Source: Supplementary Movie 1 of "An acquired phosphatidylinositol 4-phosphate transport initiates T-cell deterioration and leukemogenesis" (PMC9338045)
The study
The authors use mouse T-cells engineered to express the human lipid-binding protein ORP4L (ORP4L knock-in, KI) and ask how phosphoinositide lipids at the plasma membrane are supplied and maintained.

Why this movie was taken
To test which enzymes matter for plasma membrane PI(4,5)P2 when the cells are stimulated with anti-CD3. PI4KIIIα makes PI(4)P from PI at the plasma membrane; PIP5KB makes PI(4,5)P2 from PI(4)P. All cells are ORP4L KI T-cells expressing GFP-PH-PLCδ1 (green), a probe that binds PI(4,5)P2. Three panels side by side, labelled in the frames: left siNT (presumably non-targeting control), middle siPI4K IIIα knockdown, right siPIP5KB knockdown. Live confocal imaging at 37 °C; the methods give one image every 20 s, with 100 s of baseline before anti-CD3 (10 µg/mL). No clock, stimulation mark or scale bar is visible in the frames supplied; the movie's total real duration is not stated.

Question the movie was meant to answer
Does the PI(4,5)P2 probe signal at the cell edge change over time around stimulation, and does it behave differently in the three conditions?

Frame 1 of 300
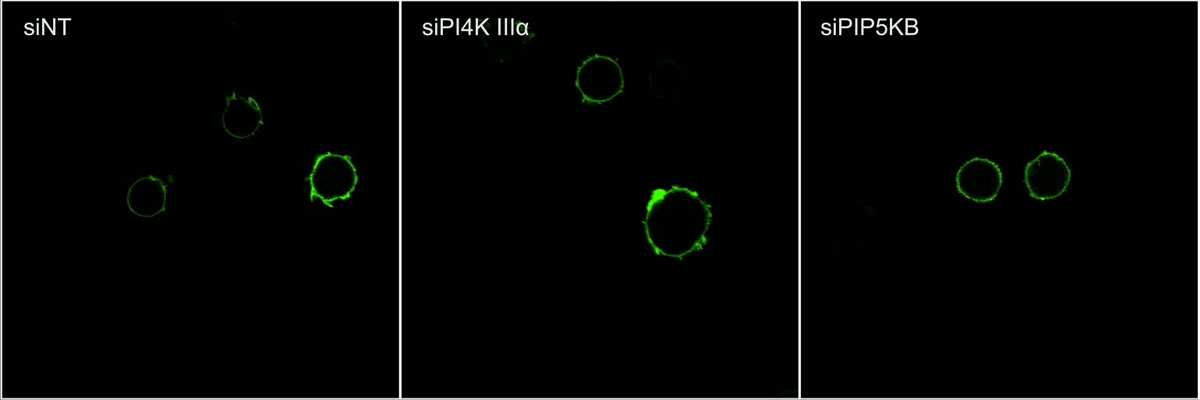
These T cells keep a pool of PI(4,5)P2 in the inner leaflet of the plasma membrane, made in two steps: PI4KIIIα phosphorylates PI to PI(4)P, and PIP5KB converts that to PI(4,5)P2. In T cells generally, anti-CD3 engages the receptor complex and activates phospholipase C, which cleaves PI(4,5)P2 into IP3 and diacylglycerol, so the pool lasts only if synthesis keeps pace. Knocking down either kinase asks which step the ORP4L-expressing cells need to sustain it.

At this first time point, presumably before anti-CD3, the pool is in place in all three conditions: GFP-PH-PLCδ1 outlines each clearly labelled cell as a thin ring around a dark interior, so most of the probe is membrane-bound. Knockdown has therefore not abolished resting PI(4,5)P2, perhaps because some enzyme remains, other isoforms compensate, or resting turnover is slow. Short projections and bright patches, probably microvilli and ruffles, stud the rings; the thick cap on the larger siPI4KIIIα cell could be folded membrane rather than locally enriched lipid. Ring brightness differs severalfold even among siNT cells, probably largely through probe expression, so each cell is best compared with its own start. Loss of PI(4,5)P2 should dim the rim and release probe into the cytosol, although IP3 also competes for this PH domain.

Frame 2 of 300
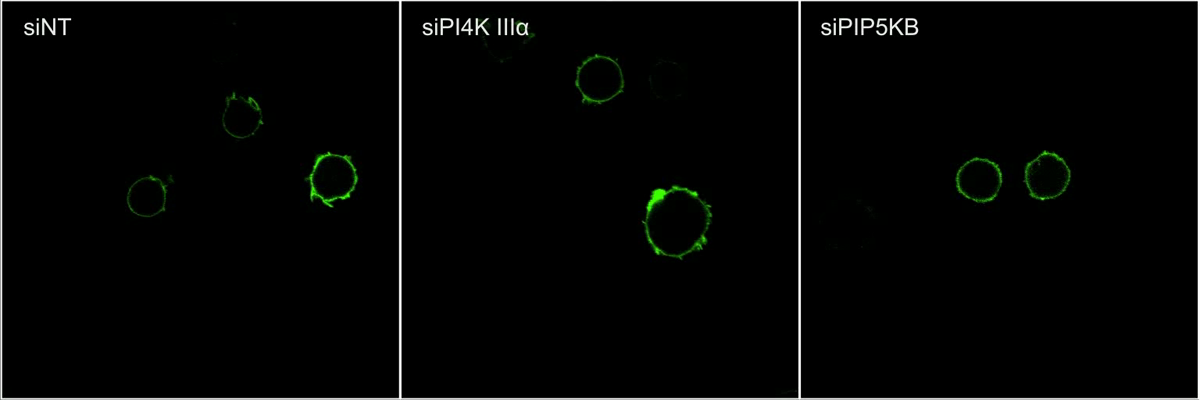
The T cells show no visible change in plasma membrane PI(4,5)P2 over this step. In siNT, siPI4KIIIα and siPIP5KB cells alike, GFP-PH-PLCδ1 stays on the rim at the same brightness and the interiors remain dark, so there is no sign of net PI(4,5)P2 loss or probe release.

Even the fine projections and the thick cap on the larger siPI4KIIIα cell keep the same shape. Microvilli and ruffles on live T cells at 37 °C usually rearrange within seconds, so such an exact match suggests that these two movie frames repeat one acquisition rather than lie 20 s apart. The step therefore cannot tell us whether the pool is stable or how fast it turns over. The barely visible outlines of very dim cells in the two knockdown panels differ slightly, but this is at the level of video compression and not evidence of rising PI(4,5)P2.

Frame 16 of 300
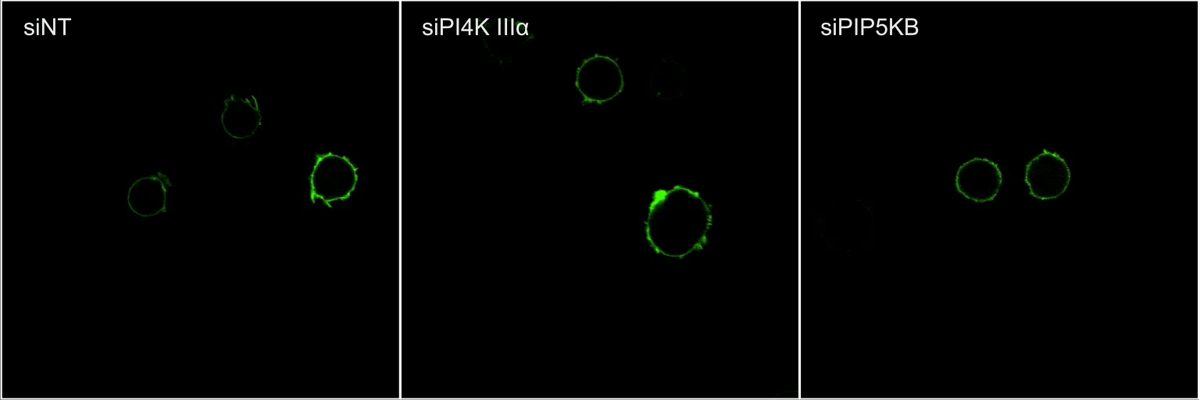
The T cells are remodelling their surface while most of their PI(4,5)P2 pool stays at the plasma membrane. In siNT cells the projections shift: a ruffle on the dim lower cell becomes more obvious, and the folds on the upper and brightest cells change shape. The thick cap on the larger siPI4KIIIα cell persists with small changes around it, which is more in line with a lasting membrane fold than a passing burst of lipid synthesis. The cells are therefore live and active, and this interval, unlike the last step, does span real time.

GFP-PH-PLCδ1 dims at the rim in all three conditions, by about 10-20% in siNT and siPI4KIIIα cells and by about 20-25% in siPIP5KB cells, yet no interior brightens. Much of this falls within the expected 100 s baseline, so it need not be a response to anti-CD3. Strong PLC activity should move probe into the cytosol, so bleaching explains a shared loss at least as well, although a little released probe spread through the interior could go unseen. The slightly larger siPIP5KB loss overlaps the siNT range and is only a hint that resting synthesis lags there.

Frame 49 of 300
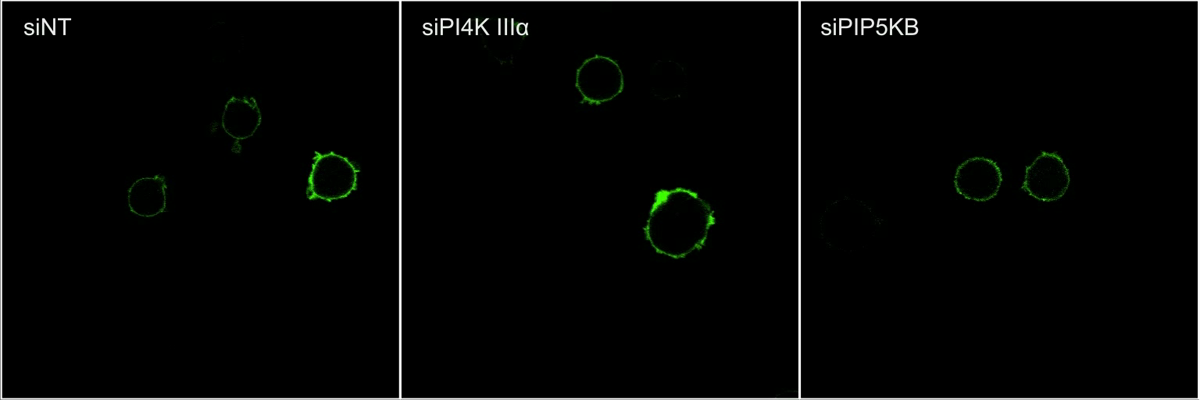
The control and siPI4KIIIα T cells regain PI(4,5)P2 probe at their surface after the initial dip, while the siPIP5KB cells do not. The siNT rims fall until about frame 32, then rise by roughly a fifth to a third and are back near their starting level by the end. Both siPI4KIIIα rims also return to about their start. The siPIP5KB rims stay at about two thirds to three quarters of theirs. New synthesis after early stimulation would explain a rise that needs PIP5KB more than PI4KIIIα, and its timing, minutes after the expected anti-CD3 addition, fits. A focus or detection shift could add to it, since faint structures near the siNT cells become visible too, but the rings keep their size and sharpness. With two or three cells per condition, this is a first hint of a difference.

The siNT cells extend new membrane as their rims recover. Late in this interval the upper cell puts out a small rounded protrusion on its lower side, ringed by GFP-PH-PLCδ1, probably a bleb or a ruffle tip. The lower cell has drawn in most of its ruffle, so surface folding is being redistributed. The larger siPI4KIIIα cell gathers brighter folds on the side away from its persistent cap. No interior shows clear cytosolic release of probe.

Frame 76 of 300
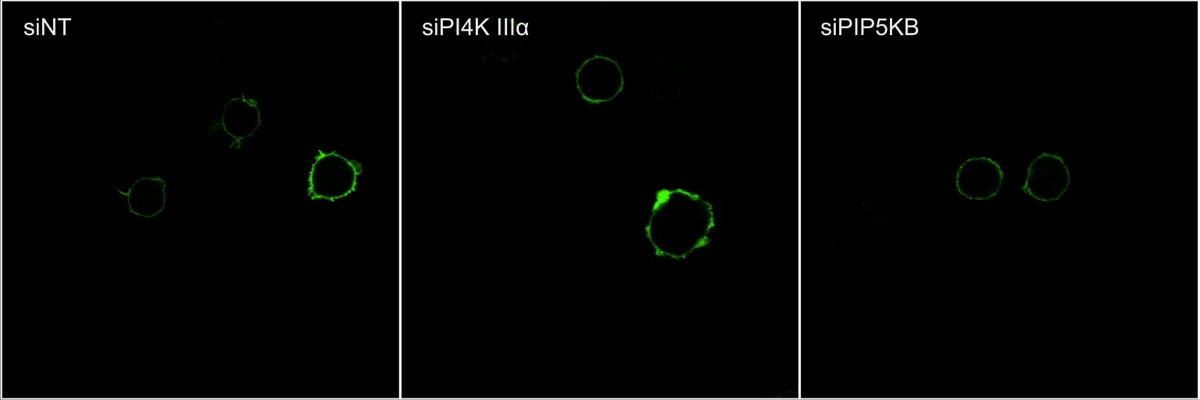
The T cells now turn from recovery to loss of membrane-bound PI(4,5)P2 probe, while the control cells protrude more actively. The siNT and siPI4KIIIα rims peak around frames 54-60 and then all dim, the brightest siNT cell included, ending about 10-25% below their level at the start of the interval. The siPIP5KB rims never peak clearly and lose about 30%, reaching half their original brightness. PLC use outrunning resynthesis would produce this, most strongly where PIP5KB is depleted. No cytosol visibly brightens, so bleaching probably shares in the fall.

The brightest siNT cell pushes out a rounded, probe-rimmed lobe around mid-interval and keeps it, while the lower cell grows a thin spike from the side facing away from its neighbours. The upper cell's protrusion splays into a forked fold, which favours a ruffle over the bleb I considered earlier. Actin remodelling early in stimulation could drive this, but ongoing resting motility is also possible.

The smaller siPI4KIIIα cell becomes smoother, but one siPIP5KB cell builds a knot of membrane on the side facing its partner, and the larger siPI4KIIIα cell keeps its cap and folds. PI(4,5)P2 activates ERM linkers that tie membrane to actin in leukocytes (PMC7073024), yet a dimming rim here does not simply predict a smooth surface.

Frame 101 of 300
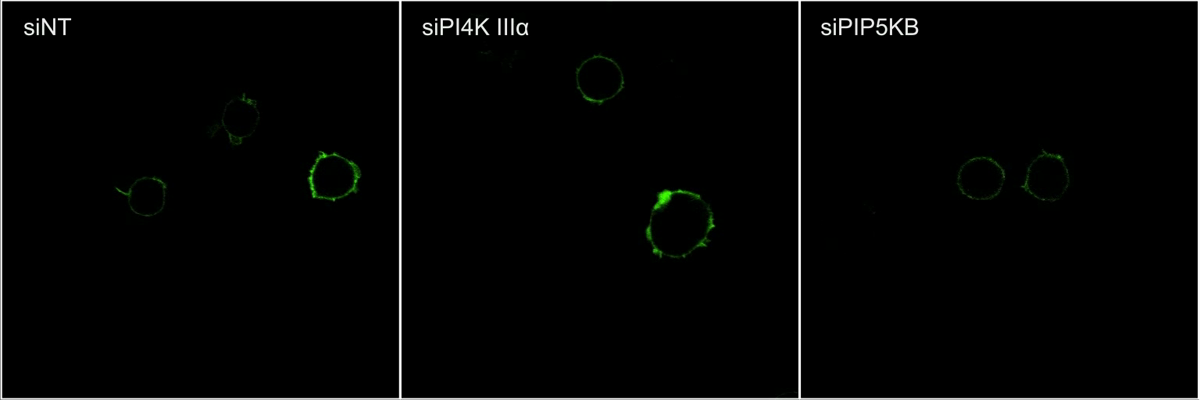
The plasma membrane PI(4,5)P2 signal now declines steadily in all three conditions. The brightest siNT cell loses about a fifth of its rim signal in this interval, the lower siNT cell and both siPI4KIIIα cells about a quarter, and the upper siNT cell more than half. The siPIP5KB rims lose nearly 40% and are left thinner and patchier, at about 30% of their start. They began more than twice as bright as the two dimmer siNT cells, so low starting signal does not explain this lead; slower resynthesis without PIP5KB could. The larger siPI4KIIIα cell also dims between its folds while its cap stays bright, as expected if stacked membrane adds signal there. The cap has been saturated until now, so some earlier loss could be hidden. The slow decline with dark interiors lacks the clear probe release expected of a strong PLC burst, so bleaching remains plausible as part of it.

The siNT cells keep remodelling: the lower cell retains its spike, the brightest partly draws in its lobe, and the upper cell's fork closes into a rounded pocket, reopening the bleb-or-ruffle question. One siPIP5KB cell keeps its knot and adds a thin projection elsewhere, so its surface is still active despite the loss of probe.

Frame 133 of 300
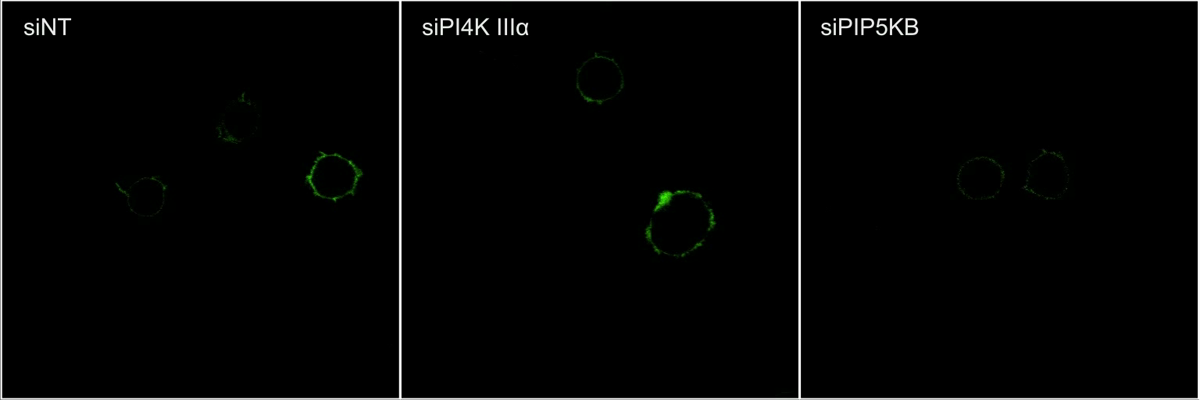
Membrane-bound PI(4,5)P2 probe keeps falling in every condition. The brightest siNT cell and the larger siPI4KIIIα cell are down to about half their starting rim signal, the smaller siPI4KIIIα cell to about a third, and the two dimmer siNT cells to about a fifth and a quarter. The fall is gradual, with no sudden step, and the interiors darken slightly rather than brighten. That fits slow net loss of the lipid only if released probe is too dilute to see, so a shared bleaching component probably contributes. Both siPIP5KB rims are now faint and broken, at about 15% of their start. They began brighter than the dimmer siNT cells, so their proportional loss is the largest, but the upper siNT cell has faded almost as far. This does not yet show a need for PIP5KB.

The larger siPI4KIIIα cell loses signal between its folds and flattens several on the side away from its cap. The cap itself dims slightly, so saturation may have hidden earlier loss there. In siNT, the lower cell's spike outlasts much of its rim, probably because closely apposed membranes add signal, while the upper cell's pocket collapses into an irregular fold, favouring a ruffle over a bleb.

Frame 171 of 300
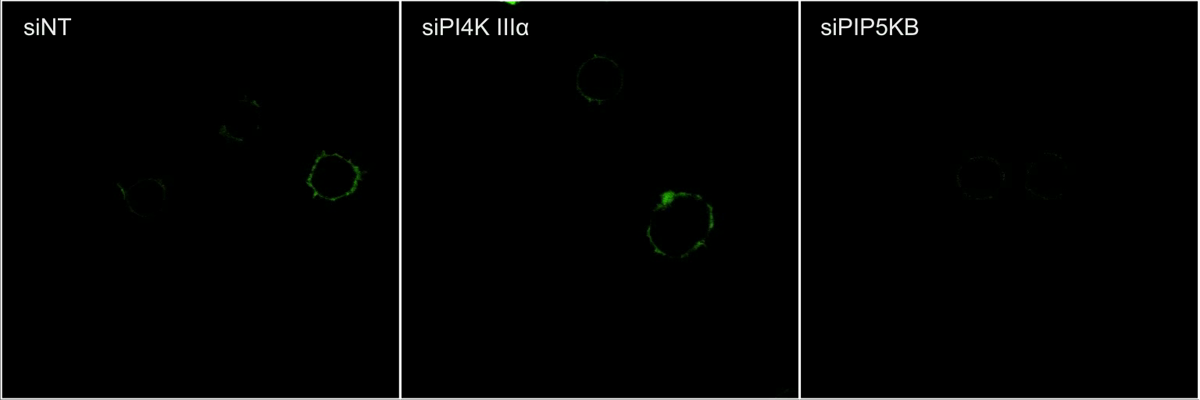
The T cells continue to lose membrane-bound PI(4,5)P2 probe, and the siPIP5KB cells are nearly without it. Their rims fade to barely visible outlines, about 5% of their start, with no matching rise in the cytosol. Continued PLC use without enough PIP5KB resynthesis would produce this. However, the upper siNT cell is also down to about 7% and the lower one to about 14%, both reduced to patches, so near-complete loss is not unique to the knockdown. In cytotoxic T cells PI(4,5)P2 falls and recovers at the synapse within about 8 min (PMC6162341); this whole-cell decline is far slower, which again suggests that bleaching adds to any consumption.

In the siPI4KIIIα cells, the smaller rim thins and the larger cell develops faint stretches beside its cap, while the cap and folds keep more signal, as stacked membrane should. That cell still pushes out a small projection opposite the cap, and the lower siNT cell's spike draws in against its body, so surface remodelling continues despite the fading. The brightest siNT cell dims to about a third but keeps a nearly continuous rim.

A bright object, probably another cell, appears at the edge of the siPI4KIIIα field. It may simply express more probe, but its brightness would also fit less prior bleaching.

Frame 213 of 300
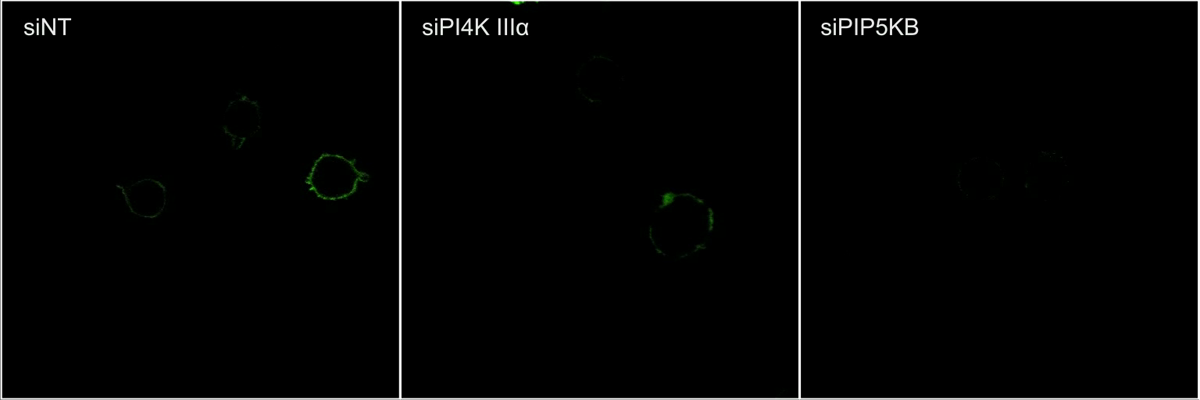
The control T cells now regain PI(4,5)P2 probe at the plasma membrane while the siPI4KIIIα cells keep losing it and the siPIP5KB cells stay near nothing. The siNT rims reach their lowest point at about frame 178, then brighten steadily: the lower cell's patchy outline closes into a nearly complete ring, the upper cell's rim returns to about a quarter of its start, and the brightest cell goes from 30% to 45%. This fits resynthesis through PI4KIIIα and PIP5KB overtaking PLC use, with probe returning from a cytosolic pool too dilute to see. Bleaching cannot reverse this way, so the rise needs rebinding or fresh probe. Refocusing of that field could contribute, but the rings keep the same diameter and sharpness.

The upper siNT cell also extends a new fold, and the brightest cell a forked projection, so probe-bearing membrane is again protruding.

The smaller siPI4KIIIα cell is reduced to fragments, about 4% of its start, and the larger cell's rim and cap dim further, to about a fifth at the rim. The siPIP5KB outlines stay barely detectable, at about 2%. A failure to replenish PI(4,5)P2 would produce this, although continued bleaching could hide a weak recovery.

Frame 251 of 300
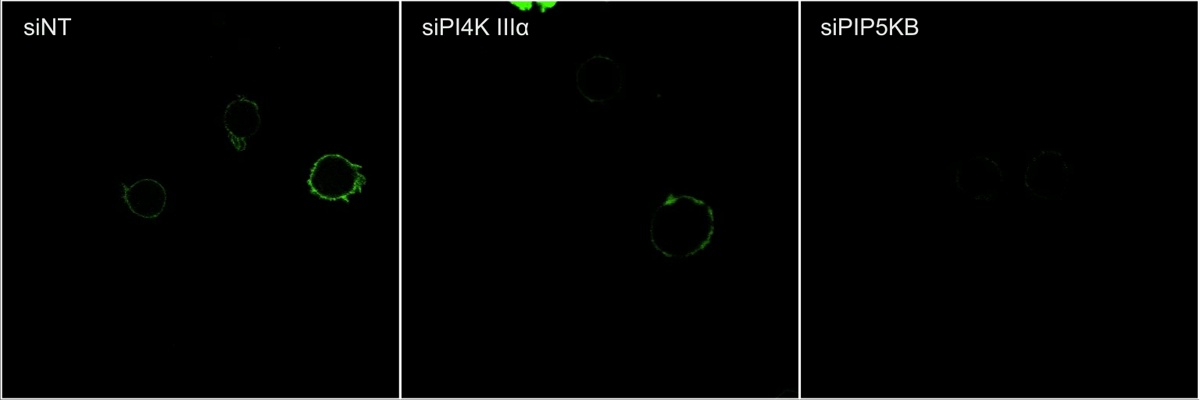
The control T cells keep regaining PI(4,5)P2 probe at the plasma membrane, and the siPI4KIIIα cells now partly follow. In siNT, the upper and lower rims close into fuller rings and the brightest cell strengthens. The smaller siPI4KIIIα cell goes from fragments to a thin ring, and the larger one's rim fills in as its cap shrinks to a narrow wedge. The divergence I noted for siPI4KIIIα was therefore partly a delay. Residual kinase or another PI(4)P source could support this recovery. The siPIP5KB outlines remain barely detectable, as expected if the final synthetic step limits recovery, although their signal was already very low.

The brightest siNT cell's interior also lightens faintly, whereas probe returning from the cytosol should darken it. Refocusing or altered detection thus remains a strong alternative.

The siNT cells also ruffle more: the upper cell's fold expands into loops, the brightest gathers clustered folds, and the lower cell's spike shortens, consistent with renewed actin remodelling.

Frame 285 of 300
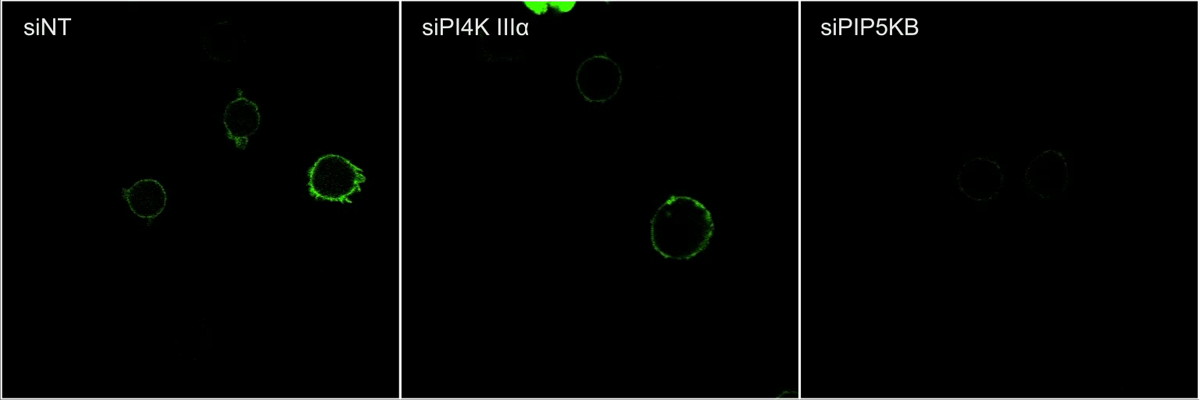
The siNT and siPI4KIIIα T cells now clearly rebuild their membrane-bound PI(4,5)P2 probe, while the siPIP5KB cells hardly do. The siNT rims are back within about 10% of their starting level. The smaller siPI4KIIIα cell forms a complete ring at about 30% of its start, and the larger one's rim nearly closes at about 60%. The siPIP5KB outlines become only slightly clearer, at about 6%. PIP5KB therefore remains the stronger candidate for a limiting step, whereas PI4KIIIα loss leaves recovery slower. Residual kinase could support the siPI4KIIIα rise.

All three siNT interiors lighten beyond where they started, and the total signal of the upper and brightest cells slightly exceeds its start. Probe moving back from cytosol to membrane should not do this, so newly made probe or a focus or detection change, with very dim neighbouring cells also emerging, probably contributes.

The larger siPI4KIIIα cell's cap reduces to small patches, with a bright spot just inside the rim, perhaps an infolding or internalised membrane. In siNT, the upper cell's loops compact into a knot while a small projection grows opposite. The lower cell extends a thin process that later fades, and the brightest cell bristles with short projections, so surface remodelling continues as the rims recover.

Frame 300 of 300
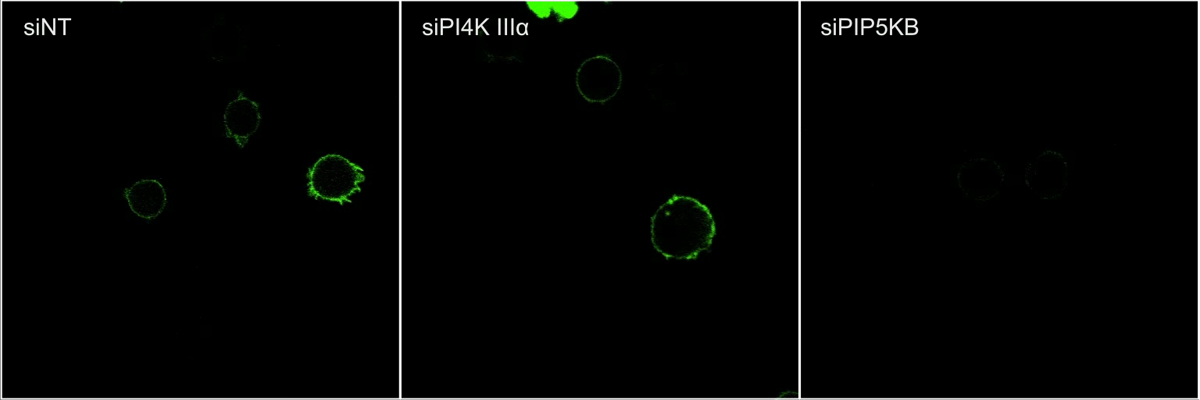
The siPI4KIIIα cells continue to regain membrane-bound PI(4,5)P2 probe, while siNT recovery levels off. The smaller siPI4KIIIα cell keeps a complete ring, now nearly half as bright as at the start, and the larger cell brightens to about 80%, mostly along the side away from its former cap. Its internal spot strengthens while staying put, so it is a persistent structure, perhaps an infolding rather than a passing vesicle. Its interior also lightens near the brightening rim, so a focus change or obliquely sectioned membrane could add to any resynthesis by residual kinase.

In siNT, the upper cell's knot shrinks and its rim dims slightly, and the lower cell becomes smoother, while the brightest stays ringed and spiky. These rims hold at about 85-90% of their start. The siPIP5KB outlines stay at about 6%, without building on their slight earlier gain.

Across the movie, siPIP5KB cells recover least, as expected if PIP5KB replenishes PI(4,5)P2. They began brighter than the two siNT cells that recovered, so dim expression is not the reason. Few cells, bleaching and a possible detection change leave this suggestive, and PI4KIIIα knockdown delayed late recovery without preventing it.

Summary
T cells make plasma membrane PI(4,5)P2 in two steps, PI4KIIIα then PIP5KB. PLC consumes it; in leukaemic T cells ORP4L couples CD3 to PLCβ3 (PMC5025801). The movie repeats each image about 2.5 times, so its 300 frames hold roughly 120 images. At one image every 20 s this is about 40 min, with anti-CD3 expected near frame 13, though no mark shows it.

At frame 1 every labelled cell holds GFP-PH-PLCδ1 at its membrane, so neither knockdown abolished the resting pool. The rims dip slightly, then siNT and siPI4KIIIα rims return to their starting level by frames 50-60 (about 7-8 min), while siPIP5KB rims do not. All then fade gradually. The siNT rims are lowest near frame 178 (about 24 min) and return to about 90%. The siPI4KIIIα rims are lowest near frame 217 (about 29 min) and reach about 45% and 80%. The siPIP5KB rims fall to about 2% and end near 6%. Surface remodelling continues in siNT and siPI4KIIIα cells, so those cells stay active throughout.

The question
Yes, the edge signal changes, and it differs between conditions in these cells. siNT rims fall and recover, siPI4KIIIα rims recover about 5 min later and less fully, and siPIP5KB rims hardly recover, missing the early rise too. They started more than twice as bright as the two dimmer siNT cells, so low expression does not explain this. The pattern supports PIP5KB being needed to replenish PI(4,5)P2, and PI4KIIIα loss delaying recovery rather than blocking it. Two or three main cells per condition, unmarked stimulation and no unstimulated control prevent a firm conclusion, including that anti-CD3 caused the fall.

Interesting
1. Interiors darken with the rims rather than gaining probe, then in siNT end brighter than they began. Simple movement between membrane and cytosol would not do this. Bleaching probably adds to the fall: in a companion PI(4)P-probe movie, specks outside the cells fade without recovering while the cell membranes recover. Ring size and sharpness change little, which argues against large defocus. I am fairly sure of the observation, less of its cause. Test: co-image an inert membrane marker and a non-binding PH mutant, with unstimulated controls and a PLC inhibitor.

2. The siNT cells ruffle and grow projections as their rims recover, most clearly the brightest cell. One siPIP5KB cell also builds a knot and a projection while losing probe (frames 36 to 121), so smoothing is not a simple result of PI(4,5)P2 loss. Later projections there could be too dim to see. My confidence in a link is low. Test: image F-actin and phospho-ERM, and rescue with siRNA-resistant PIP5KB.

3. The larger siPI4KIIIα cell loses its thick cap, and its rim later refills, while a stationary internal spot appears by frame 285 and strengthens to frame 300. Folded membrane may be unfolding into the surface, with an infolding left behind. The cap's loss is clear, but the explanation is speculative and rests on one cell. Test: three-dimensional imaging with a general membrane dye and an extracellular tracer.

